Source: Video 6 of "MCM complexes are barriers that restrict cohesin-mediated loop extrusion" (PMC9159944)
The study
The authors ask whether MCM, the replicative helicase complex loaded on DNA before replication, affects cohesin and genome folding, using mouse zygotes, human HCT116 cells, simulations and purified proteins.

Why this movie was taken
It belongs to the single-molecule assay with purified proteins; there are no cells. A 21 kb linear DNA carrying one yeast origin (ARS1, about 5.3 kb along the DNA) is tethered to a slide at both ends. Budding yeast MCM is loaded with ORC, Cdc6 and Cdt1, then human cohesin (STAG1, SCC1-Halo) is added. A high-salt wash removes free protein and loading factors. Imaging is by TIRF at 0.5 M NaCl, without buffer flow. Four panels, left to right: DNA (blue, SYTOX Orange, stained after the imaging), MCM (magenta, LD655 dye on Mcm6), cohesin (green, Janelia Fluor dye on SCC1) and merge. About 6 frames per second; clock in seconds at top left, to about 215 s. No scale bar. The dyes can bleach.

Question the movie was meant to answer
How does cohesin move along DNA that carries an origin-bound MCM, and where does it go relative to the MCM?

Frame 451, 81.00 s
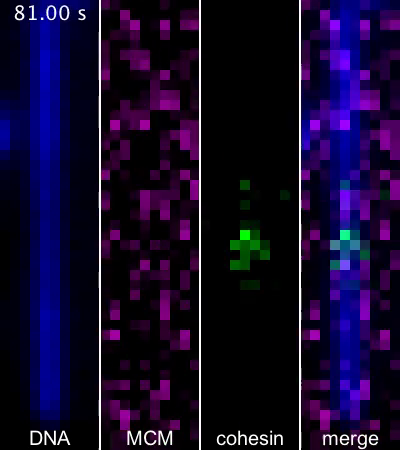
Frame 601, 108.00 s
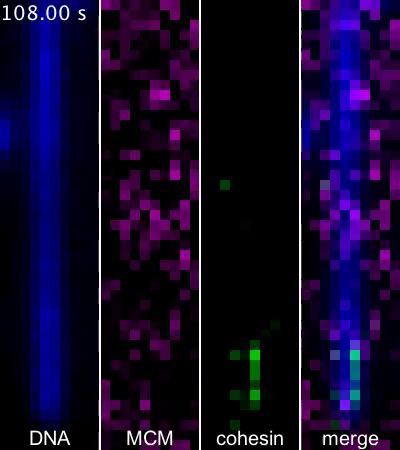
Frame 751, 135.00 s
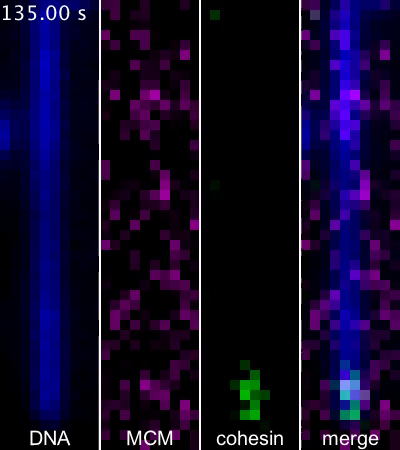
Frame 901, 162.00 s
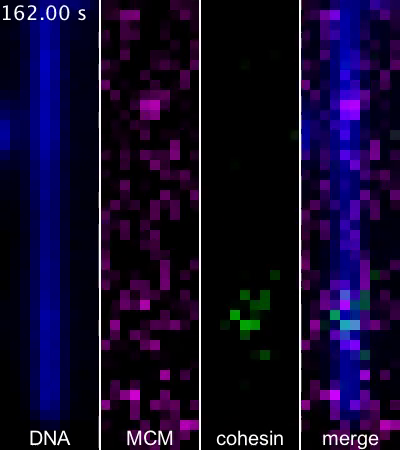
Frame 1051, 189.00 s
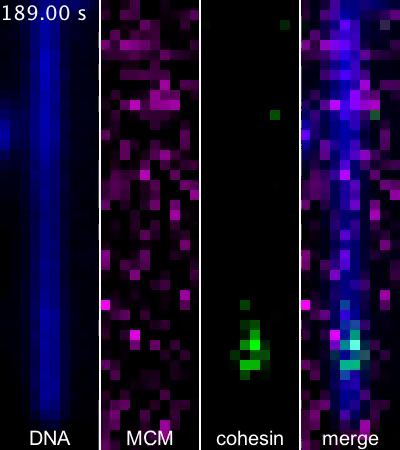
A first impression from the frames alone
MCM passage switches off after about 65 s while cohesin keeps sliding fast. Frames: by my tracking cohesin changes sides 21 times by 65.16 s, then never clearly in about 150 s, despite about 31 approaches to within roughly 1 kb. Late excursions still cover many kilobases per view, so mobility is not lost. A fixed passage probability per encounter predicts neither phase well. Inference: one partner changed state (ring opening, mode of DNA entrapment, MCM-DNA conformation), or illumination caused photodamage or crosslinking that made the pair impassable. The cause is not visible.

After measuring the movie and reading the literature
One DNA roadblock went from leaky to tight
On one DNA molecule the ring-shaped protein cohesin slid past an MCM helicase about as often as it passes bare DNA for roughly 40 seconds, then never got past it in the last 150 seconds while sliding just as fast; the cause is unknown and no other movie shows it clearly.

The missing test first: nothing here can name the cause. That needs many trajectories, varied laser dose or a label for ring opening, and none is available. The claim rests on one DNA.

On that DNA the first reader is right that passage stops. Cohesin, which moves about 4 kb between frames, changes sides 21 times, last at 65.2 s, and then stays on the long arm in 418 of 418 frames. It still comes within 1 kb of MCM 27 times, with steps as large as before. The timing needs correcting: 19 of 21 changes are over by 38 s, followed by one lone round trip.

The early phase is as odd as the late one. Bypasses were 18 of 32 encounters before 52 s, against 105 of 163 on DNA without MCM scored the same way. After 65.5 s they were 0 of 48. Simulated diffusion needs the crossing probability to fall at least about tenfold. With one fixed probability, 0 of 15,000 runs gave the sequence, and 1 of 14,000 met a looser version. Broken DNA, drifting MCM and fading cohesin do not fit.

It is not shown to be general. Of three other MCM movies, two are blocked throughout and one, movie 3, is suggestive: 10 of 21 bypasses, then 0 of 32, then 10 of 94. Its change-point gain (11.2) is close to that of a DNA with no MCM (up to 9.4), so natural bursts could explain it. The main movie's gain, 19.4, is well above both controls (at most 9.4).

I suspected the red dye, because an MCM bleaching step falls at or near the change in both movies. The test did not support this: 13% and 11% of all possible times fit equally well, and the main movie's rate fell before the step. Light damage is still possible, as is an unprompted change of shape in MCM or cohesin.

The paper prints this kymograph (Extended Data Fig. 10d left) as infrequent passage and gives each molecule one averaged score. The nearest other result is CTCF, where most diffusing cohesins are blocked while the rest pass repeatedly. What is left as new is a change within one DNA, seen once.

The authors could settle how common it is by fitting one-state and two-state passage to their 64 and 162 trajectories, aligned to MCM dye steps, with MCM-free DNA as the burstiness control.

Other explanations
1. Constant passage probability plus luck: 0 of 15,000 runs (strict), 1 of 14,000 (looser). Picking display examples raises this; still below 0.03. Caveat: real cohesin is burstier than my model, since no-MCM movie 1 reaches a gain of 9.4 where the low-salt model gives 11.2 or more in 0.3% of runs. The model's p values are therefore too small for movie 3; the main gain of 19.4 stays well above both controls.
2. Late crossings missed by slow sampling: cohesin moves about 4 kb per frame. A freely entered short arm would hold it about 25% of the time; seen in 0 of 418 frames. Rare sub-frame visits not excluded. About 0.03.
3. Broken or detached short arm: post-stained DNA is full length and MCM stays put. About 0.02.
4. Cohesin dye loss or slowing: brightness step 31 s after the last crossing, step size unchanged. Rejected.
5. Loss of an MCM hexamer instead of bleaching: cannot be told apart at 52 s, but should weaken the block (inference), and the rate fell earlier. About 0.05.
6. Photodamage or crosslinking: not excluded, about 0.3. Movies 2 and 5 block from the start, and movie 3 crosses again, so light is neither needed for a tight block nor always permanent.
7. Unlabelled protein or dark MCM arriving: free protein washed out, labelling about 90%. About 0.05-0.1.

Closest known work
Nearest: PMC9159944 (source, opened): plots this molecule; reports mean permeability and scatter between molecules. Left as new: the change in time within one DNA and its size.
PMC10132984 (CTCF, passages read): about 64% of diffusing cohesins blocked, "the remaining cohesin traversed CTCF multiple times". Same split between molecules; partly explained by CTCF orientation; no switch in time in the passages read.
PMC5167347 (passages read): cohesin passes obstacles up to about 11 nm, not about 21 nm; suggests it may alternate between conformations on DNA. A proposal, not an observed switch.
PMC8961423 (passages read): MCM double hexamers can switch to sliding at 0.5 M NaCl (about 1%). A change of MCM mobility; here MCM stays put.
PMC12699295 (preprint, passages read): CTCF permeability set by fast conformations; other protein, much faster.
PMC6701924 (passages read): wild-type MCM double hexamers are stable once formed; no cohesin.
Not opened: PMC7615807, PMC7998030.

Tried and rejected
Measurements against my reading or my first draft:
- Movie 3 as a firm repeat: withdrawn. Gain 11.2 against 7.0-9.4 in no-MCM movie 1; change point poorly placed (12-147 s); 10 of 94 later bypasses.
- Dye-step coincidence: not significant (13% and 11% of times fit as well).
- No-MCM movie 1 also slows (16/18/6 or 16/19/10 changes per third) and ends with 39 s without a change.
- My paper-style score gives 5 of 85 "bypasses" in movie 2, where cohesin never changes side; so I rely on side changes.
- One of 14,000 looser simulated cases did match.
- Simulated rms step (3.7-3.8 kb) is slightly below the late 4.2-4.5 kb.
Rejected artefacts: duplicate frames (none in main), MCM drift, cohesin bleaching, slower cohesin, threshold choice (0.5 kb adds one isolated round trip at 60.5-60.8 s).

